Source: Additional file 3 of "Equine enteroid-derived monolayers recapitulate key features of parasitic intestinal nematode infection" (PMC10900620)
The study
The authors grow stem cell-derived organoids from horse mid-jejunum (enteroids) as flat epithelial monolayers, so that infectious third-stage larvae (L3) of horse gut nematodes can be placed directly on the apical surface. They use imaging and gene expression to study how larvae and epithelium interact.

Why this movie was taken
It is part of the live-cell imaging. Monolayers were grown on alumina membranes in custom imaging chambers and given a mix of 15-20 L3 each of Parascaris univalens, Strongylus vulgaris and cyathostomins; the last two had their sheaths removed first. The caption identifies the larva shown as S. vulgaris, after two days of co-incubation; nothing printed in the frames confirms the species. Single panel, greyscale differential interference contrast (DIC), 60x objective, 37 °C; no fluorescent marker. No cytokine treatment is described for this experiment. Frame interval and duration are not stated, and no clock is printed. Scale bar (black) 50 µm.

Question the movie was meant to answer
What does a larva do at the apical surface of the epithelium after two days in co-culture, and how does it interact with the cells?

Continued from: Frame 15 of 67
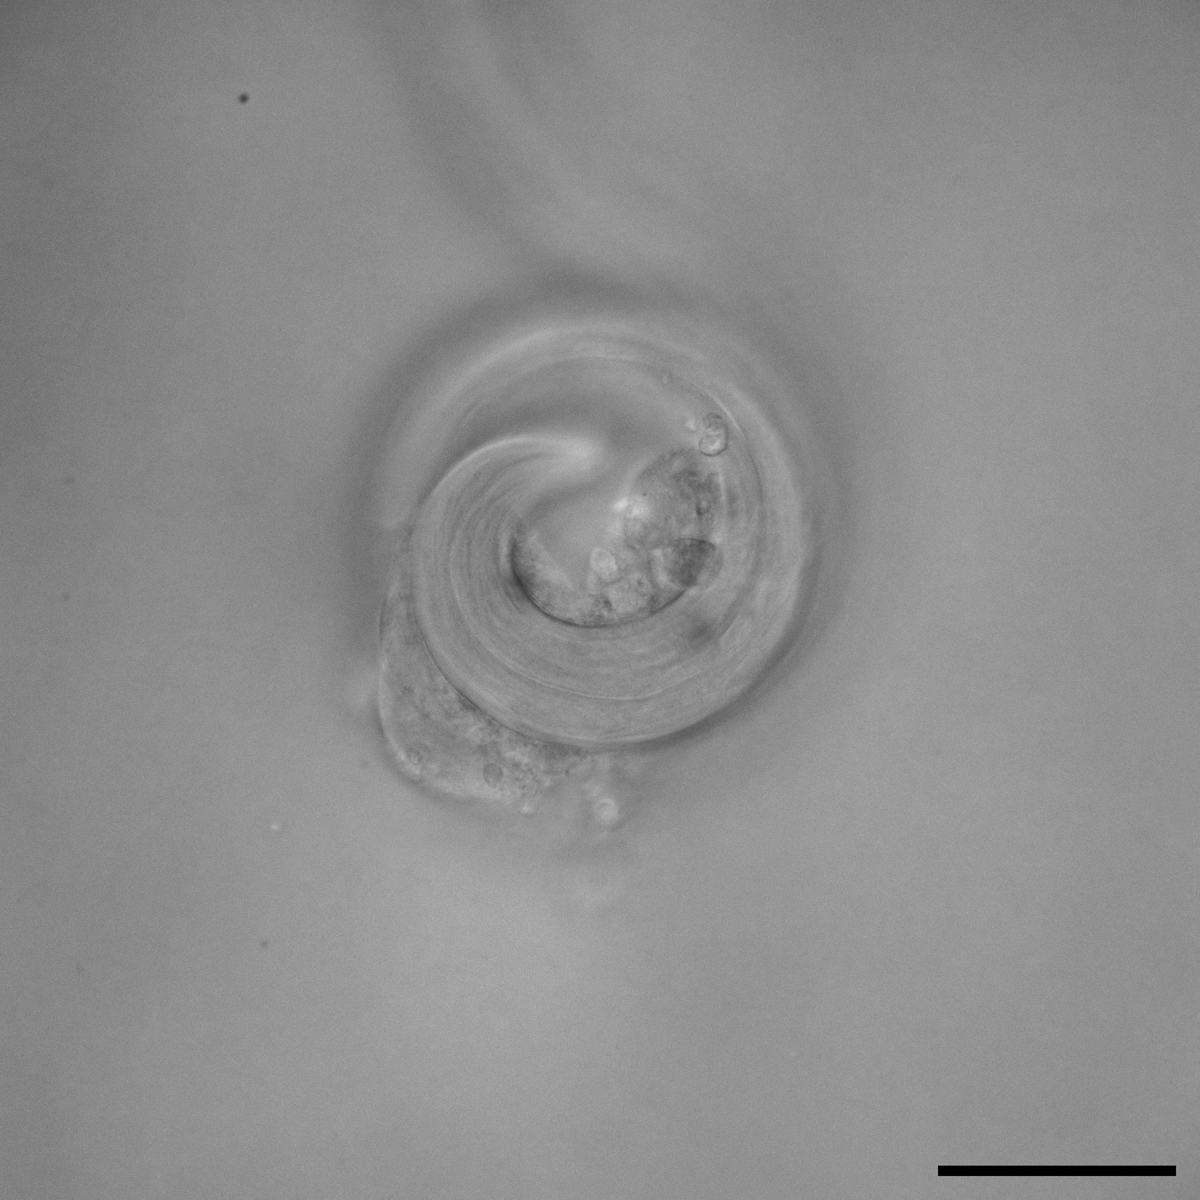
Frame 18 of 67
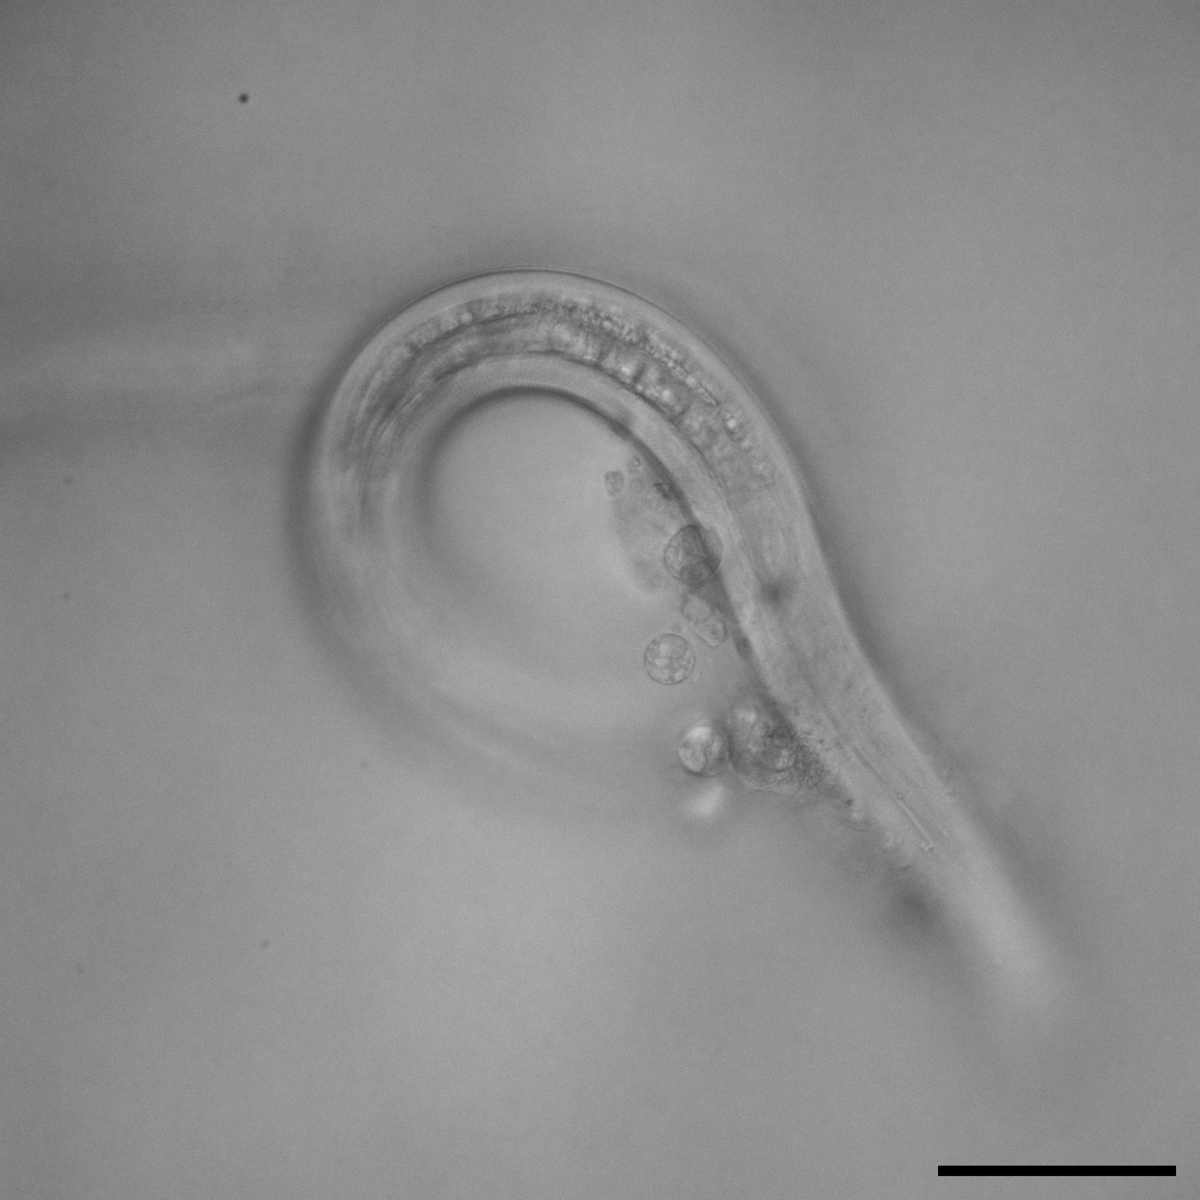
The larva unrolls its spiral from the tip backward, the reverse of the coiling just seen. The end swings out first while the rest stays coiled, then the whole limb straightens and sweeps its tip roughly 100 µm sideways around the still-bent mid-body. The inner longitudinal muscles probably relax progressively from the tip while those on the mid-body hold.

The emerging end was briefly sharp and bluntly rounded, and the intestinal cells stop at least 100 µm short of it, leaving room for a pharynx. Both restore confidence in the head label, though no mouth is resolved.

Straightening draws the clump back into a trail about 100 µm long. The dark cell stays against the body wall, and a round, mottled cell about 11 µm wide follows the limb without visibly touching it, so a mucus-like tether or dragged fluid probably carries it. Smooth round cells are visible again, so focus or overlap probably hid them earlier. The outer veil is no longer resolved. The blurred tip leaves probing undecided, and feeding is not visible.

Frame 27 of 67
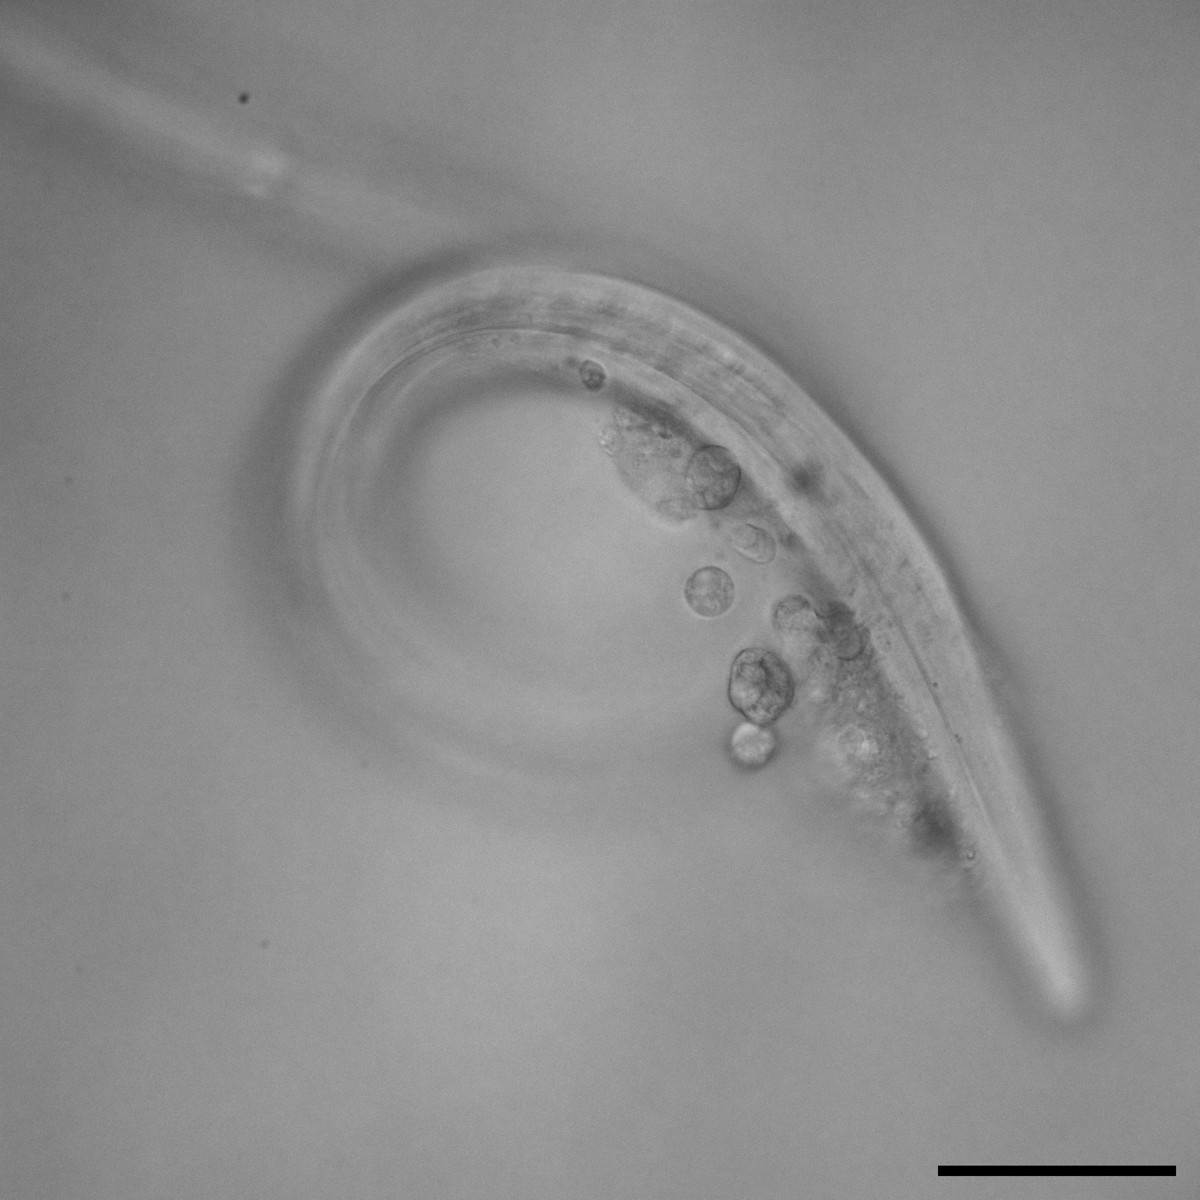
The larva makes one more sweep and then comes to rest, so its activity here comes in bursts. The probable head end first bends outward into an S, then swings back to a gentle inward arc and barely moves thereafter. The outer longitudinal muscles probably shorten briefly, then both sides settle into a steady balance of muscle tone, body pressure and cuticle elasticity. The wider mid-body loop suggests some relaxation there too. A thin central line in the head limb could be the pharyngeal lumen, though a cuticle ridge is possible.

The attached cells shift about 17 µm toward the mid-body bend as the limb moves, keeping their order. The detached-looking round cell, about 10 µm wide, then stays beside the resting larva, favouring a mucus-like tether over dragged fluid. A mottled cell about 14 µm wide and its bright neighbour are now sharper and keep distinct outlines. The blurred tip shows no probing movement during this pause, and neither feeding nor penetration is visible.

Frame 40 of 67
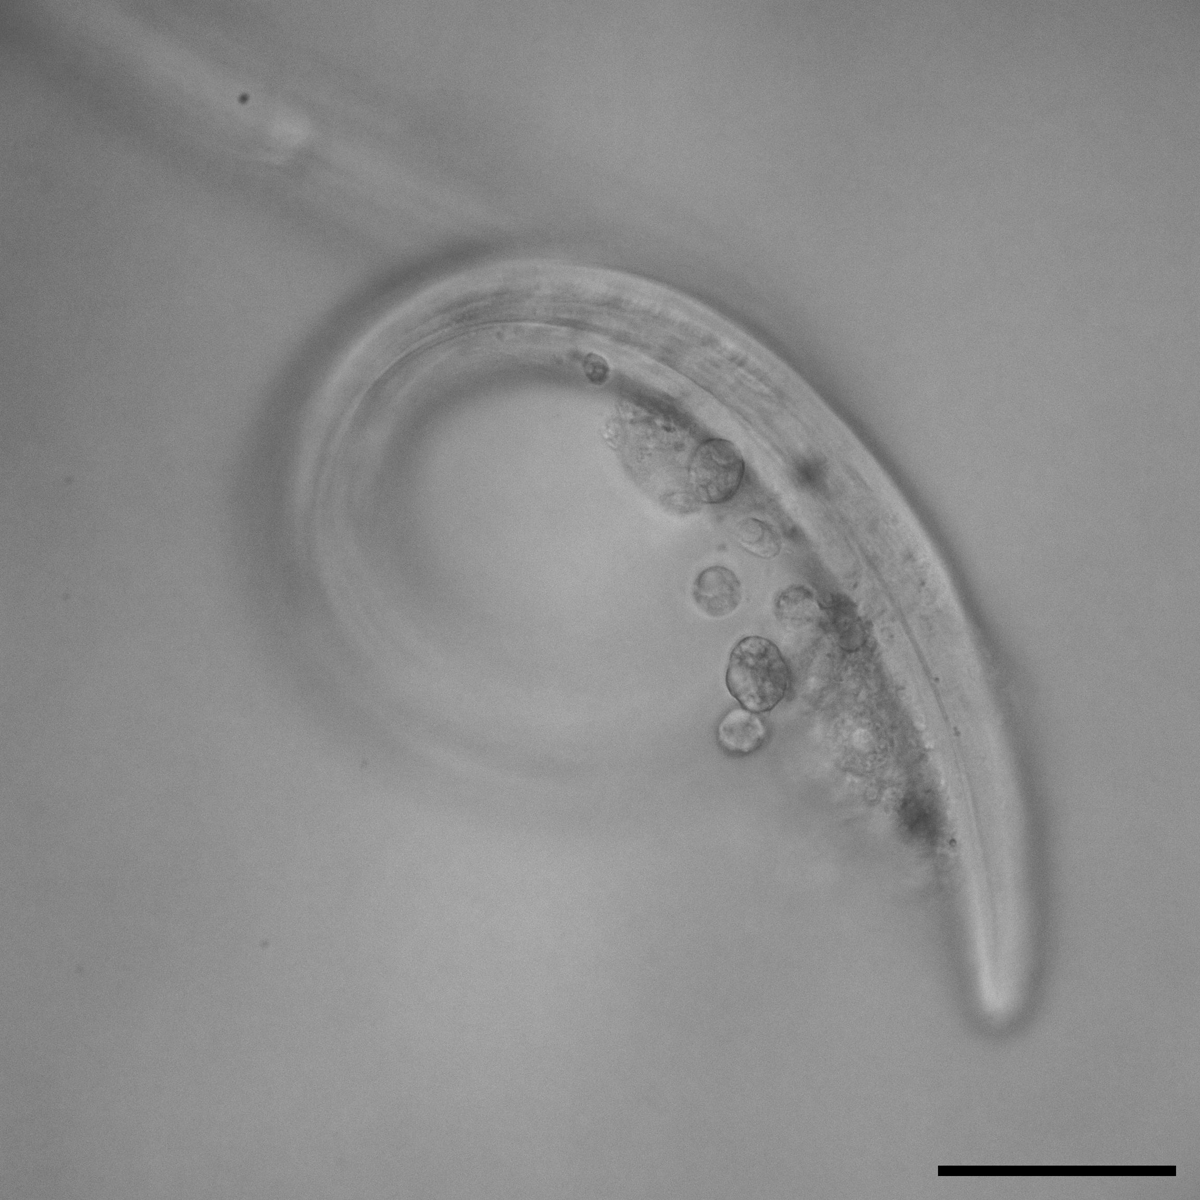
The larva stays at rest for most of this interval, apart from one brief twitch of its probable head tip, which shifts about 2 µm and returns by the next view. It then starts moving again at the same end, so the pause was quiescence rather than loss of muscle function. Between the last two views, the front 70 µm or so flexes inward and the tip swings about 13 µm, while the mid-body loop barely shifts. Local contraction of the inner longitudinal muscles would do this. The blurred far limb, which carries a bright defocused body with it, instead creeps about 8 µm over the whole rest, so the renewed bending itself is visible only at the head.

The central line bends smoothly with the head and can now be followed almost to the tip. This makes a pharyngeal lumen more plausible, although a lateral cuticle ridge would follow the same curve.

The attached mass and outlying cells move only a few micrometres and keep their order, fitting loose tethering. Their outlines persist through rest and renewed bending, so there is no visible cell rupture. The tip remains about 40 µm ahead of the dark body with no cell resolved beside it, so this flexion shows no feeding or penetration.

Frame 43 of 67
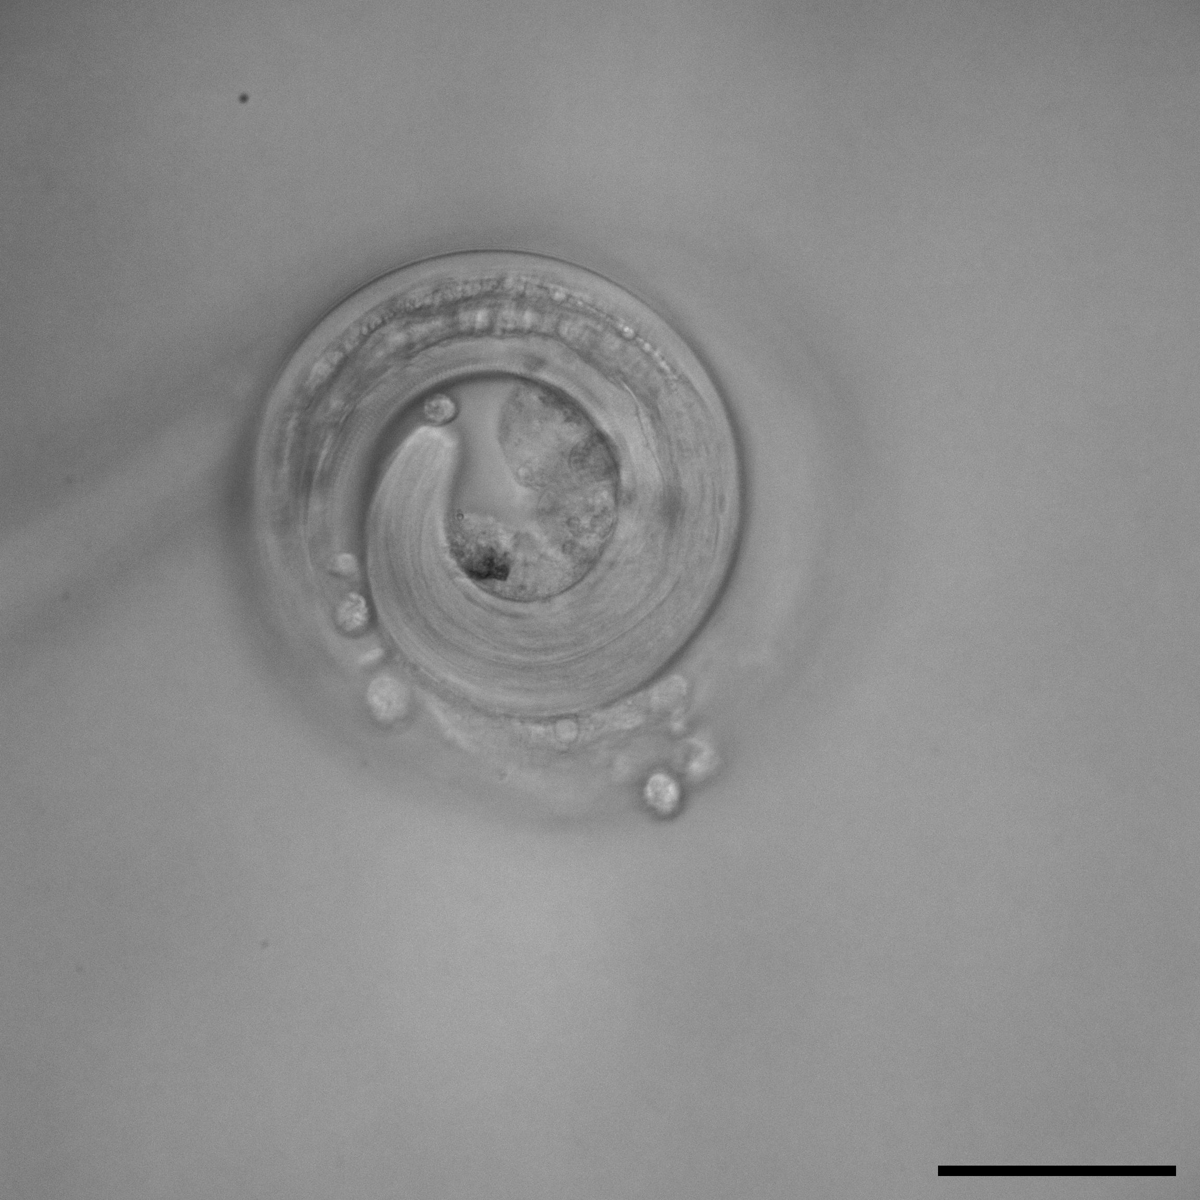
The larva goes from rest to full activity, winding its probable head end into a spiral about 100 µm across. The front flexes first and the bend then spreads back along the limb. Finally the mid-body tightens and the far limb swings round. The inner longitudinal muscles probably shorten in that order, as in the earlier coiling, so this looks like a repeated motor pattern.

The trail of cells is gathered into a clump on the inner wall. The dark body rides with the head limb and stays within about 45 µm of the tip, so firm attachment to the cuticle is now better supported. A granular veil with rounded cells reappears along the outer flank, supporting a collar that had only left focus.

The blunt tip ends beside a small, intact cell on the mid-body wall. This could be chance contact, and neither ingestion nor probing of the sheet is visible. Many parallel lines now run to the tip, probably cuticle ridges or muscle, which weakens my reading of the single central line as pharyngeal lumen.

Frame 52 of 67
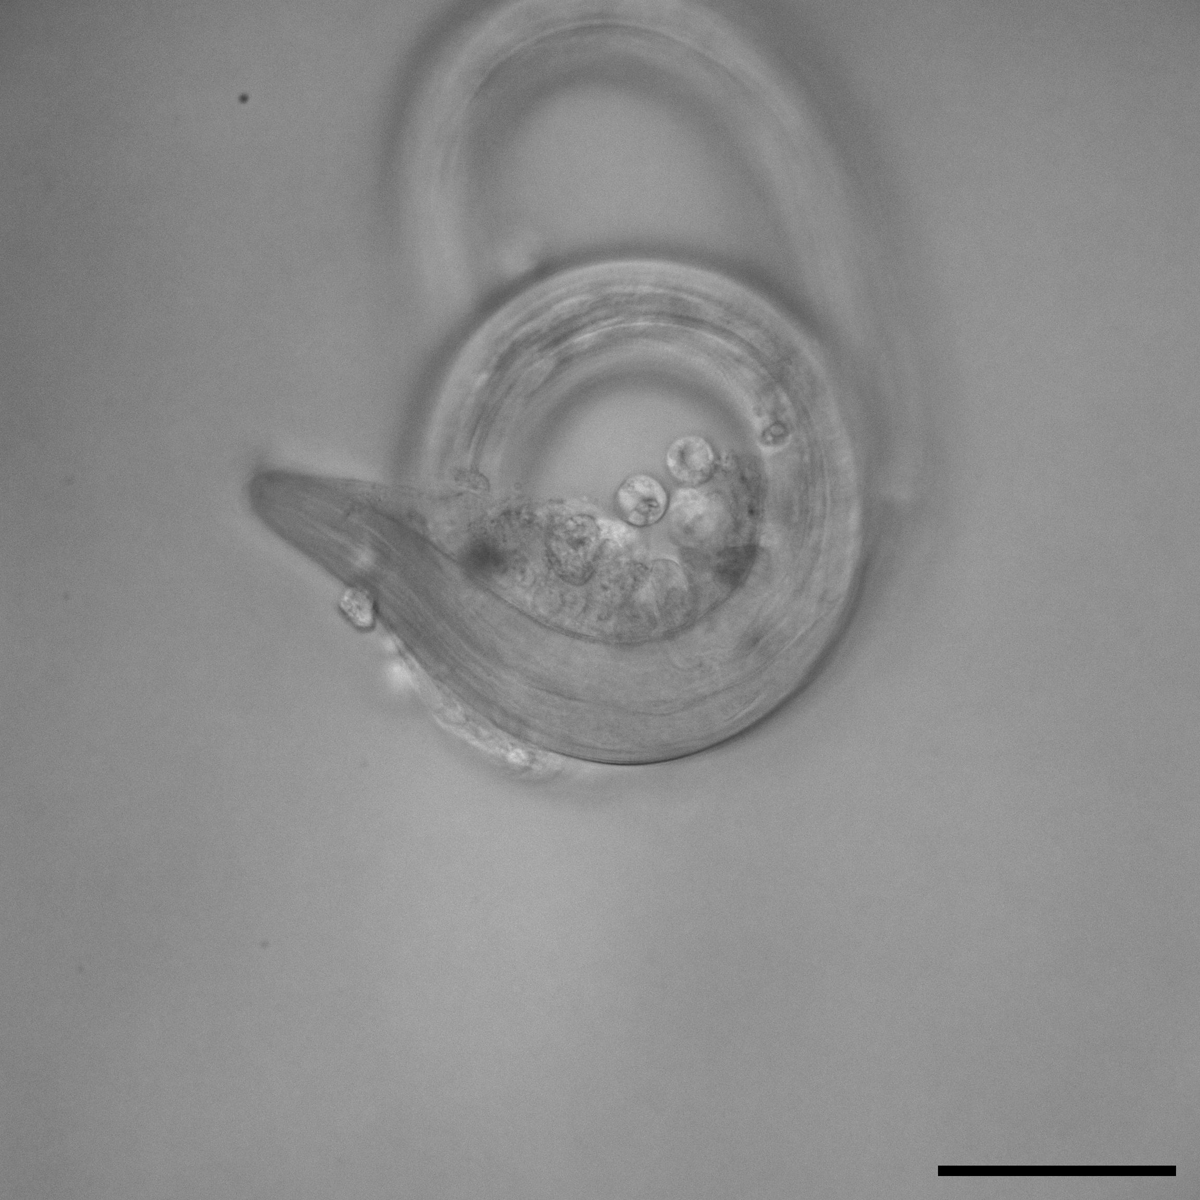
The larva winds its head limb further inward, holds the coil briefly, then releases it while the rest of its body swings round into a second loop. The inner longitudinal muscles probably sustain their contraction through the hold. They then relax first near the head, which ends up crossing the mid-body and projecting outside the ring. The other limb moves from trailing away to an arch beside the coil, so the whole worm also rolls or rotates.

During the hold, a small cell stays at the blunt tip as the tip winds onward. If it is the same cell as before, adhesion now seems likelier than the chance contact I suggested. It stays outside the body and is no longer resolved at the blurred tip, so nothing shows ingestion.

The granular mass stays on the inner flank, its dark body about 50 µm behind the tip, while a cell and part of the veil ride the outer flank, further supporting a collar. Two round cells, each 10-11 µm wide, keep smooth outlines and mottled interiors, with no visible rupture.

